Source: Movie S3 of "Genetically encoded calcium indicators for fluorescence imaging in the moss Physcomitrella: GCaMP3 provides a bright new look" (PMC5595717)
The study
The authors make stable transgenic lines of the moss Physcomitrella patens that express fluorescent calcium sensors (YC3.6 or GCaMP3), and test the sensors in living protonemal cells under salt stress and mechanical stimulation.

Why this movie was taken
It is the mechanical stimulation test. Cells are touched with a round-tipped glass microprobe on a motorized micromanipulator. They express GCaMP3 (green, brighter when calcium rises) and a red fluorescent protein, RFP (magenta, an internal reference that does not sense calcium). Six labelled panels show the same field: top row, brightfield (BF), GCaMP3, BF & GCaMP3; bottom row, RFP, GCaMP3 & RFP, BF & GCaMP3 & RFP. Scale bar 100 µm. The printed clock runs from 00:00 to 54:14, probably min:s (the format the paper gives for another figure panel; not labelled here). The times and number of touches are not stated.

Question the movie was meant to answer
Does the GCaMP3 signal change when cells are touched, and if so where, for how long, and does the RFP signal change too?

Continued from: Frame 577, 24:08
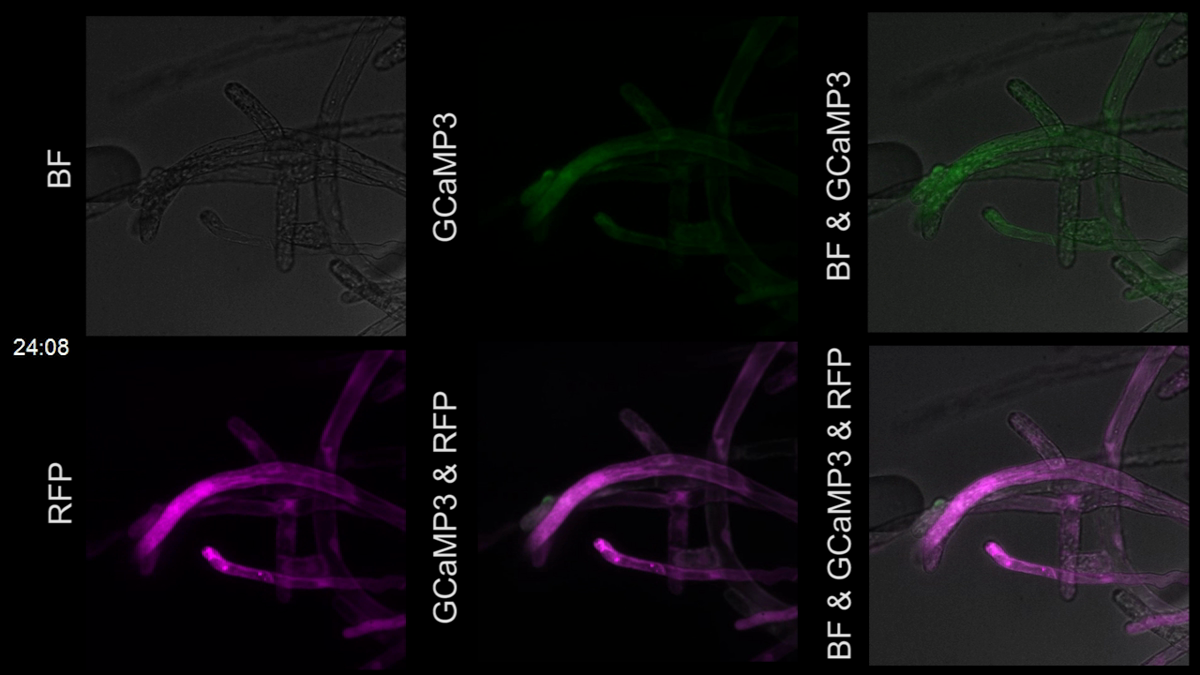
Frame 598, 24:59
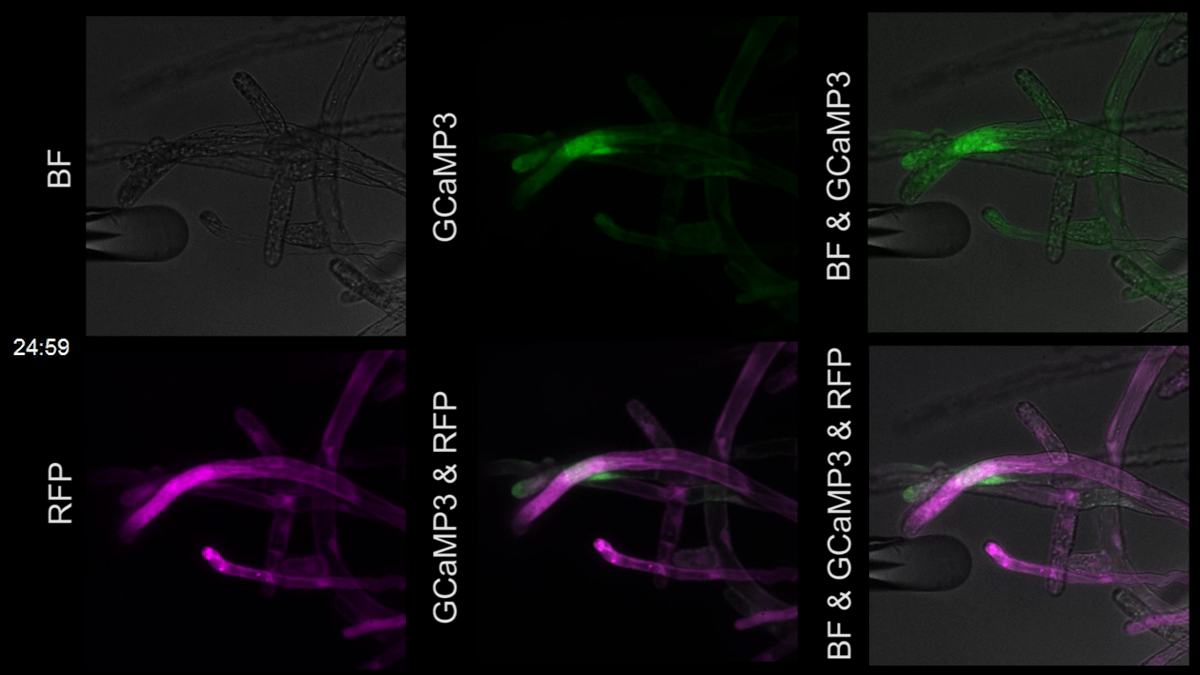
The touched group of filaments raises calcium again as load is released, repeating the pattern at 14:36. The microprobe still bends the free ends at 24:21 with no clear flare. By 24:34 it has slipped off and the filaments are recoiling, and GCaMP3 begins to brighten behind the ends. It climbs through 24:46 to 24:59, after the cells have largely settled and with the microprobe at most brushing the arching tip, while RFP stays nearly steady. Release may open channels, or calcium entry begun under load may be amplified by stores; the movie cannot separate these.

The responding cells differ from those at 14:36. The arching cell's own end, which filled with signal then, now stays RFP-dominated. GCaMP3 is instead bright at the tip of the RFP-poor short cell and where that filament passes beneath the bend, emerging along the arch's lower edge and starting at a sharp transverse line. The short filament probably crosses here, and the line may be a cross-wall in it. The upright branch and curved tip remain dim.

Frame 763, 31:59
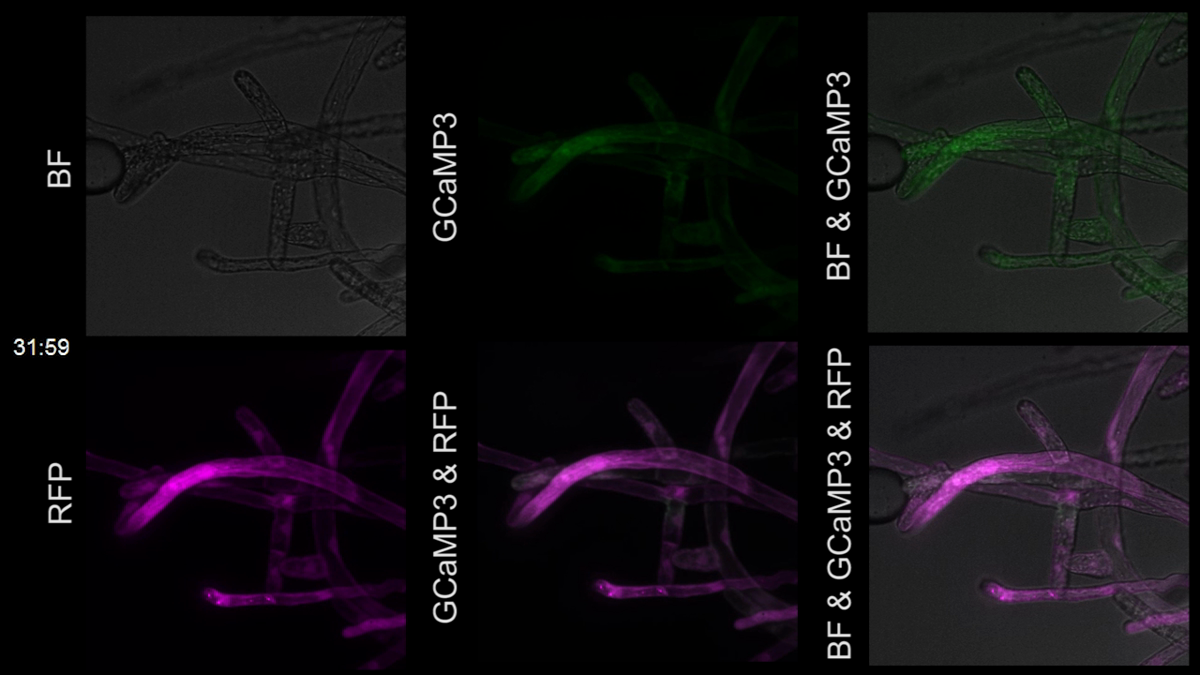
The flare in the group peaks, spreads and clears, and firmer touches then set off rises in further cells. GCaMP3 is brightest at about 25:13 to 25:25. It advances along the RFP-poor cell and stops at a transverse line by 25:38, when the cell lying lowest beneath the arch and the filament from the opposite side are also raised; all fade by about 26:29.

At 26:42 the microprobe sharply bends the curved filament without an immediate rise. Its basal cell flares by 26:54 and its end by 27:07, with a sharp boundary between them. The stubby cell starts at the end facing the probe at 27:07, then fills. Both are nearly at rest by 29:39. The tip stayed quiet when lifted at 11:00, so stronger or faster strain is probably needed.

The probe pushes the downward branch until about 30:05. The branch flares at 30:30 to 30:43, to over five times rest relative to RFP, and is back by 31:21. A second, smaller rise, about twice rest, follows at 31:59 without contact. Calcium can therefore repeat after one stimulus, perhaps as stores refill and release again.

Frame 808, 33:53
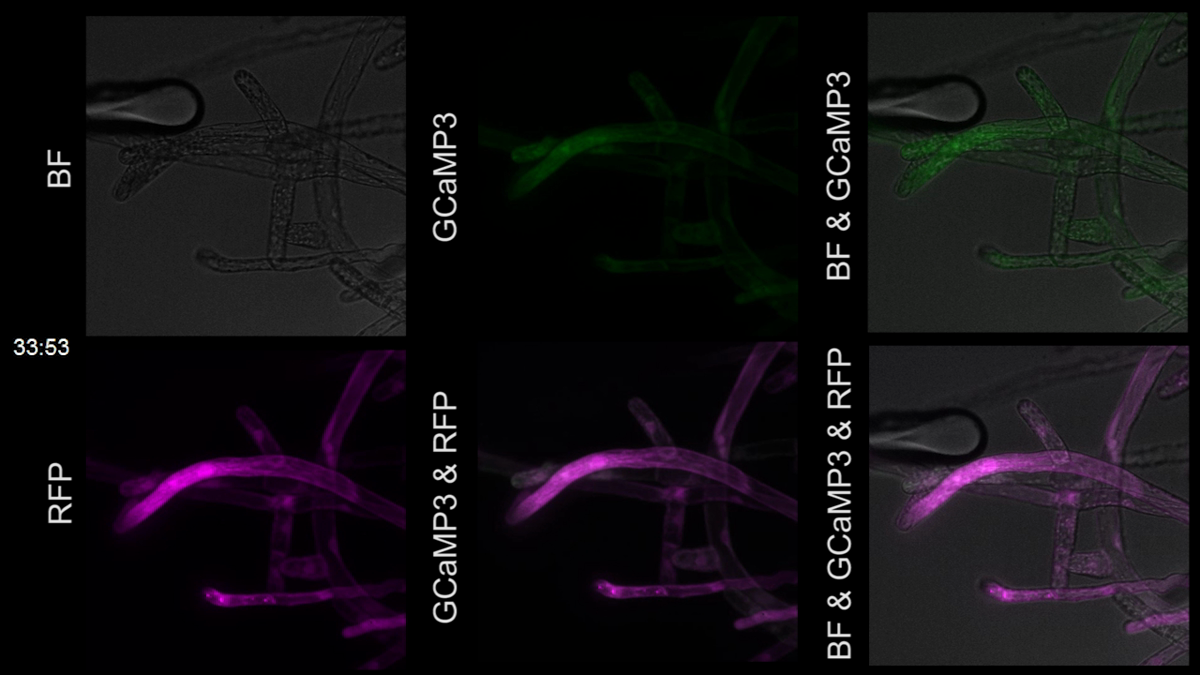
The arching cell goes through light probing without a clear calcium flare, while two other cells show rises. The microprobe draws back by 32:24, returns to the free ends at 32:50 to 33:03 and leaves again by 33:15, and the merge over the arching cell stays RFP-dominated. Strain here was probably too small to open enough channels. Desensitisation after repeated touches is possible, but needs a stronger push to test.

The downward branch clears its second rise by about 32:50 and shows a faint third one at 33:28 to 33:40, gone by 33:53, with RFP steady. The three come about 90 s apart and shrink, suggesting a damped repetition of entry or release after the one push.

At 33:40 the filament reaching the group from the opposite side is raised about threefold relative to RFP, with RFP at its usual level. The microprobe lies above the group rather than over this filament, so optical distortion is a poor explanation. The arching end was briefly blurred at 33:28, so the rise may follow a touch made between frames. The upright branch stays quiet.

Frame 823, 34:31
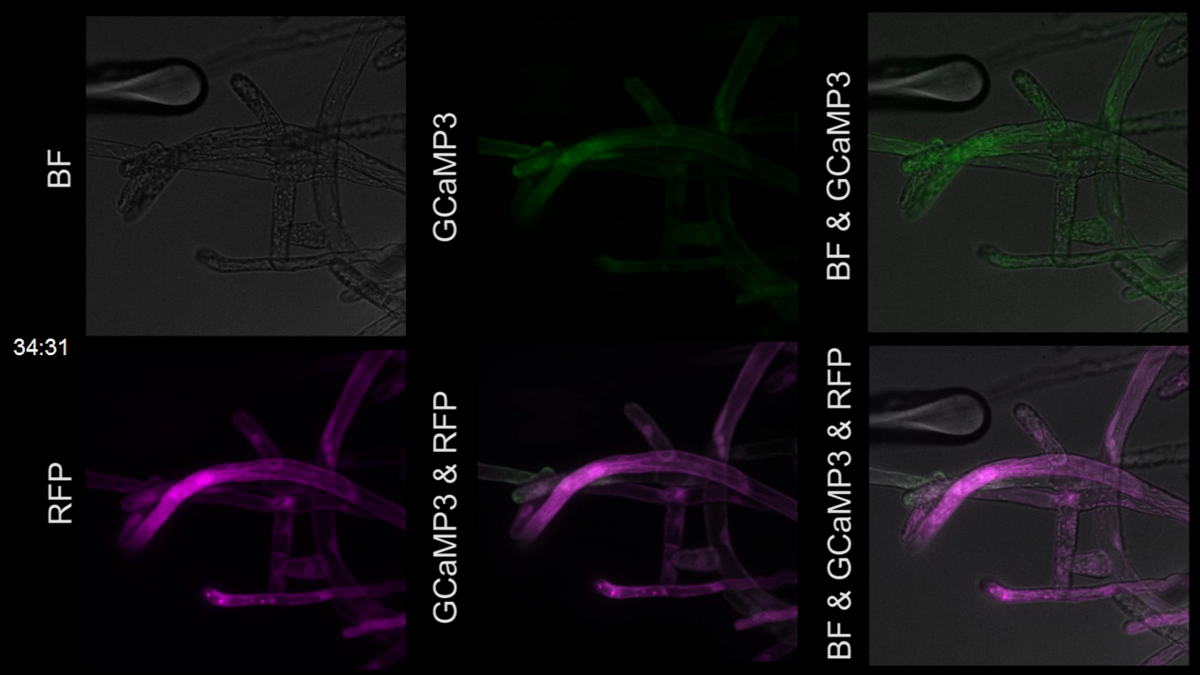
The filament reaching the arching group from the opposite side, already raised before this push, raises its calcium further after it. The microprobe presses the free ends inward at 34:06 and has drawn back by 34:19, when GCaMP3 is bright along this filament and at the rounded end where it meets the group, over four times its resting level relative to RFP. At 34:31 it is still nearly as high, with the probe's shaft clear of it. RFP along it stays near its usual level, so sharper focus cannot explain the excess.

The arching cell springs back and refocuses without a large flare. Its merge pales behind the bend at 34:19, while RFP is blurred, but is RFP-dominated again by 34:31. This push visibly bent the cell, so weak strain alone is a poorer explanation for its silence. Desensitisation, or a rise still to come as after the 24:34 release, remains possible. The upright branch and curved tip stay quiet.

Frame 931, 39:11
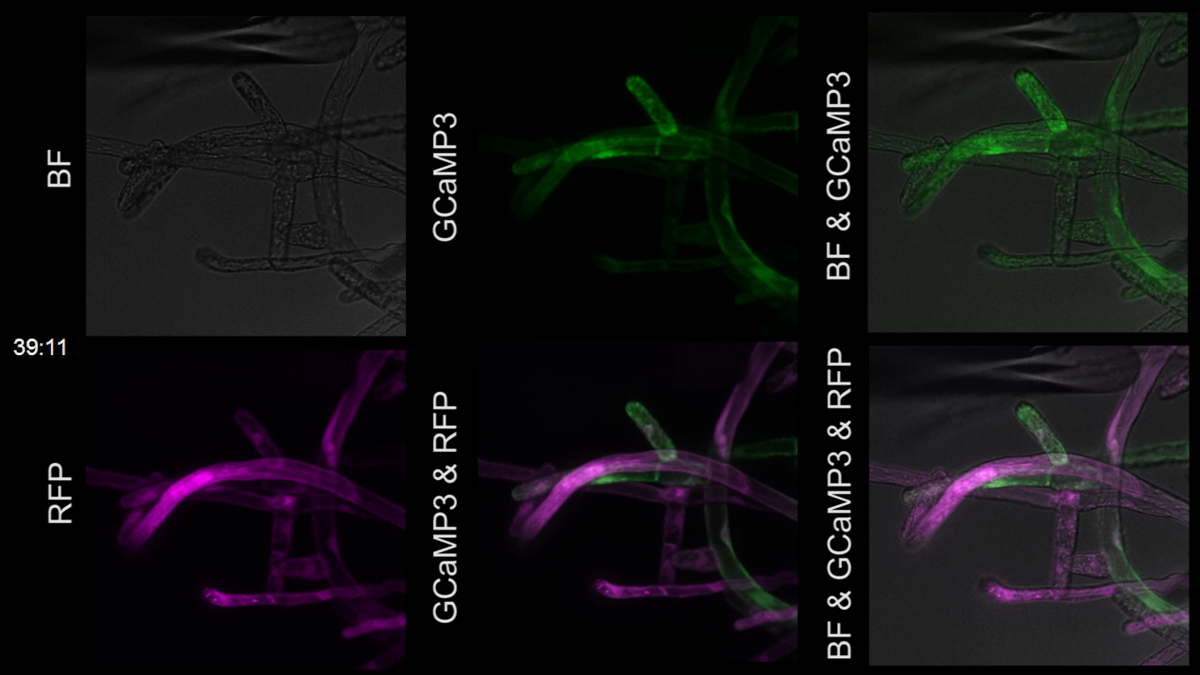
The upright branch now raises its calcium strongly after repeated probing, within a run of rises in neighbouring cells. The microprobe presses its tip several times between 35:10 and 38:33 with little GCaMP3 change. Only once it is clear does the tip brighten, by 38:58, and by 39:11 the whole branch flares with its RFP nearly steady, again suggesting a delayed or release-linked response.

The RFP-poor cell beneath the arching filament flares first, by 38:33, so the branch did not trigger it. Its signal ends at the same transverse line as at 25:38, which is probably a cross-wall.

Untouched cells are also active. The tall filament rises at its base from 35:22, peaking there near 36:20 and in its far part about 45 s later, a front moving at roughly 1 µm/s that clears by 38:33. The curving filament below it then brightens, most strongly lower down by 39:11, as does a filament crossing behind. Force passed from the pushed branch, a signal relayed between connected cells, or spontaneous activity could explain these. The curved tip and downward branch stay quiet, so this is not field-wide.

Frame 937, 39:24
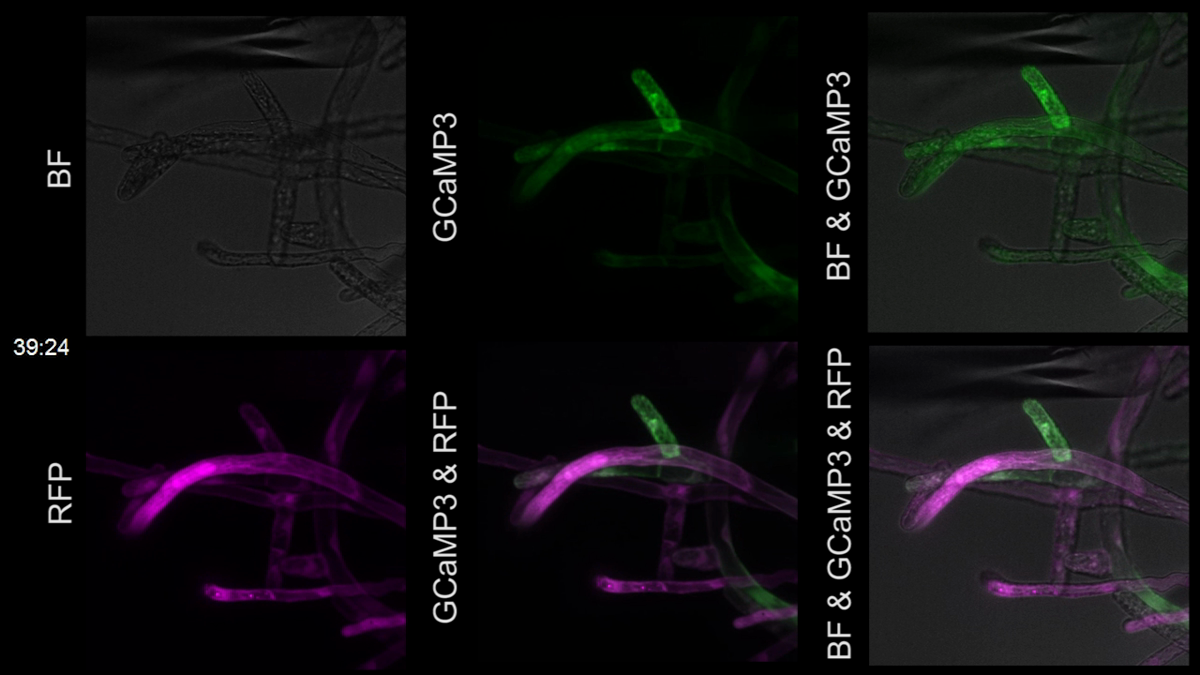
The upright branch is still raising its calcium, now along its whole length. GCaMP3 brightens from base to tip in 13 s, and the paler, RFP-tinted middle seen at 39:11 becomes GCaMP3-dominated. RFP also gains as the branch shifts and focus changes, so only part of the brightening need be calcium, but GCaMP3 stays far above rest relative to RFP. Calcium is probably still entering or being released faster than pumps remove it. The microprobe's shaft passes just beyond the tip, so renewed light contact cannot be excluded.

The RFP-poor cell beneath the arch is dimmer in GCaMP3 and may already be recovering, so the two cells do not keep the same time course. The transverse line stays put as the signal falls, supporting a cross-wall.

The microprobe has now reached the tall filament: its rounded end overlaps that filament's far part, which blurs and loses RFP as well as GCaMP3. It is probably being pushed out of focus, with no calcium rise visible in it yet. The curved tip stays quiet.

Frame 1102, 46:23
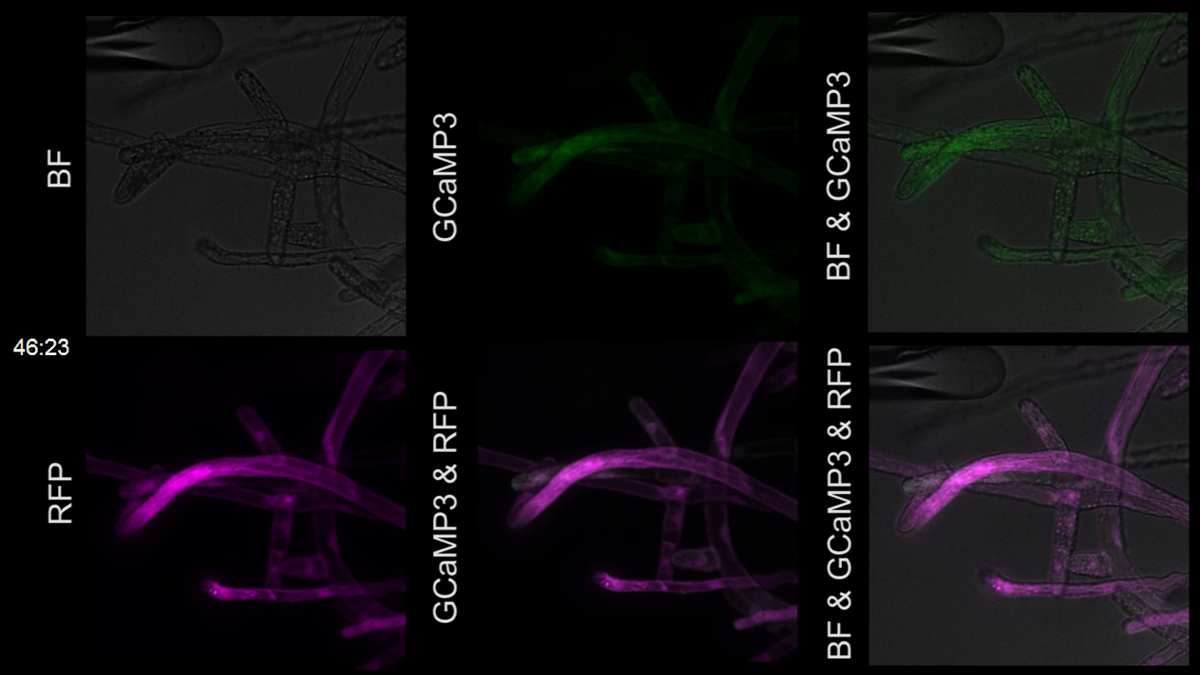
Several cells keep producing calcium rises after the microprobe has stopped touching them. The upright branch is near baseline by about 40:40, keeping its RFP. The stretch of arching filament behind the first cross-wall has meanwhile risen to over twice rest at 40:02 to 40:14, and recovers by 41:31.

The tall filament, pressed at 39:24 and brushed at 40:02, brightens from 41:19 to 41:31 in the far part that was pressed, peaking there near 42:15 and at its base about 45 s later. Steady RFP and position make this a likely wave, again near 1 µm/s but opposite in direction to the one at 36:00. Its lag of over a minute after contact leaves a delayed touch response or spontaneous activity possible.

The filament from the opposite side and the downward branch then rise between 42:22 and 43:12, and the lowest cell beneath the arch more slowly, peaking at 44:04 and settling by about 45:33. None of these is touched at the time. A relay between cells, late effects of handling or spontaneous rises could explain them; spontaneous waves occur in moss filaments but are usually rare [PMC12944216].

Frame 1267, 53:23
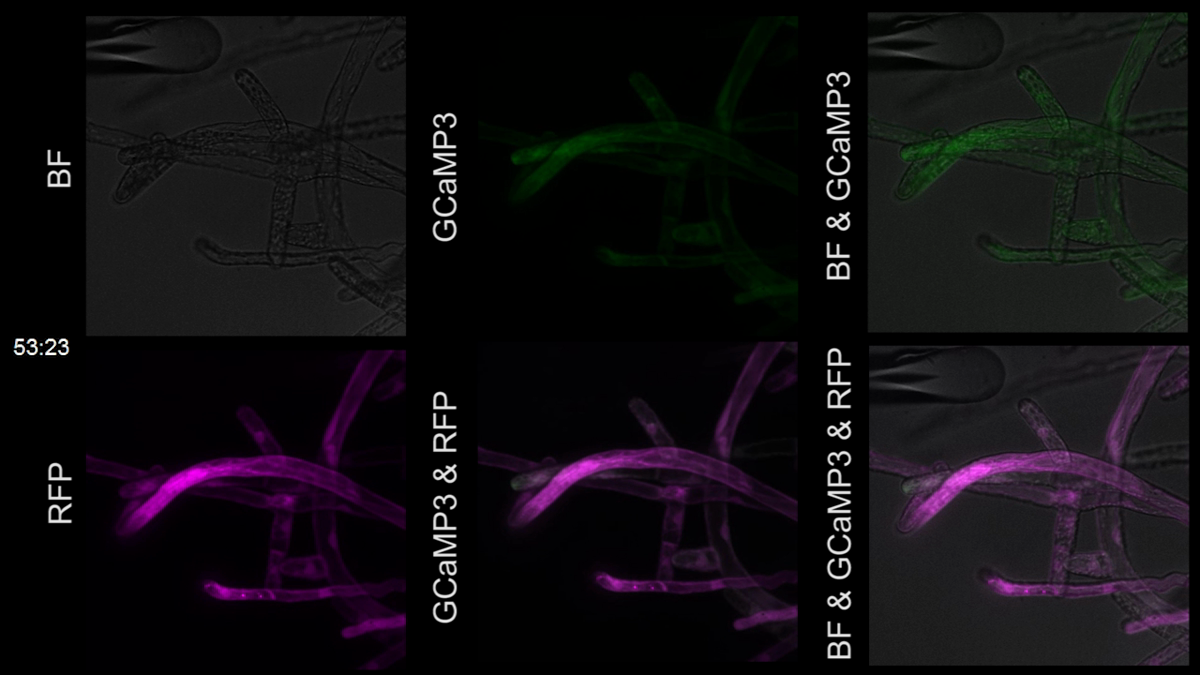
With the microprobe still withdrawn, the cells hold near resting calcium, apart from a few small local rises. From 46:23 to 53:23 no large flare appears in any filament. Pumps are probably balancing a small leak. The filaments keep their shape and their RFP, so repeated probing has caused no obvious leakage or collapse.

The curved filament's basal cell rises to about 1.7 times rest at 47:27 and recovers by 48:05. The upright branch's tip gains about a third at 49:34 to 50:25 and again at 52:32. A spot beside the tall filament at the edge of view brightens from 52:45. RFP stays flat in each, and nothing touches these cells, so small rises continue without direct contact. The large rises up to 44:04 have stopped, which suggests that they depended at least partly on handling, though the two kinds may share a mechanism.

The short cell's GCaMP3-rich look persists at rest, so it mainly reflects low RFP rather than raised calcium. In the curved filament, bright RFP spots are rearranged along the cell, probably internal bodies moving.

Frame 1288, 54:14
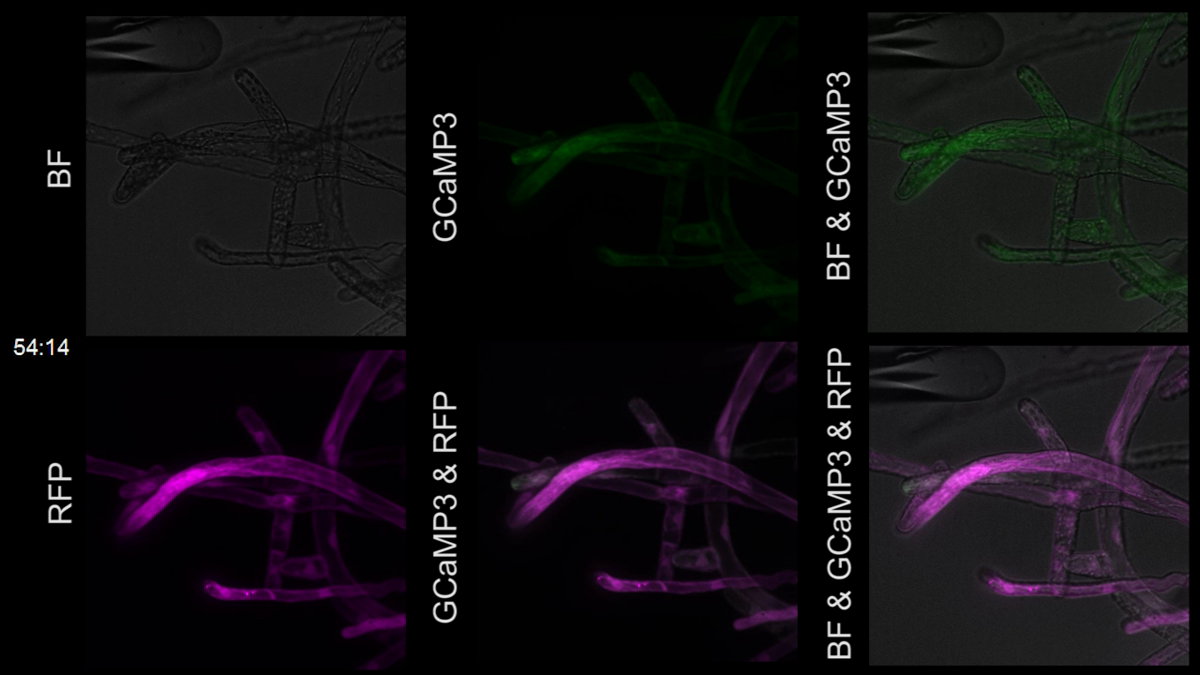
The cells finish the movie at or near resting calcium. From 53:23 to 54:14 GCaMP3 stays low in every filament, with the microprobe still withdrawn and RFP unchanged overall; the small spot beside the tall filament at the edge of view fades back by about 54:01. Only small local rises have appeared since about 45:30, favouring handling after-effects for the larger untouched rises, though the movie lacks an untouched control period long enough to settle this.

The curved filament keeps rearranging its bright RFP spots while its GCaMP3 stays flat, so internal traffic continues at resting calcium and these cells are probably alive.

Overall, touched cells raised GCaMP3 locally, sometimes under load and often after release, and each rise was usually over within about one to three minutes. RFP changed mainly with displacement or focus, supporting real calcium rises. The delayed, repeated and untouched rises mean that not every flare can be assigned to direct contact.

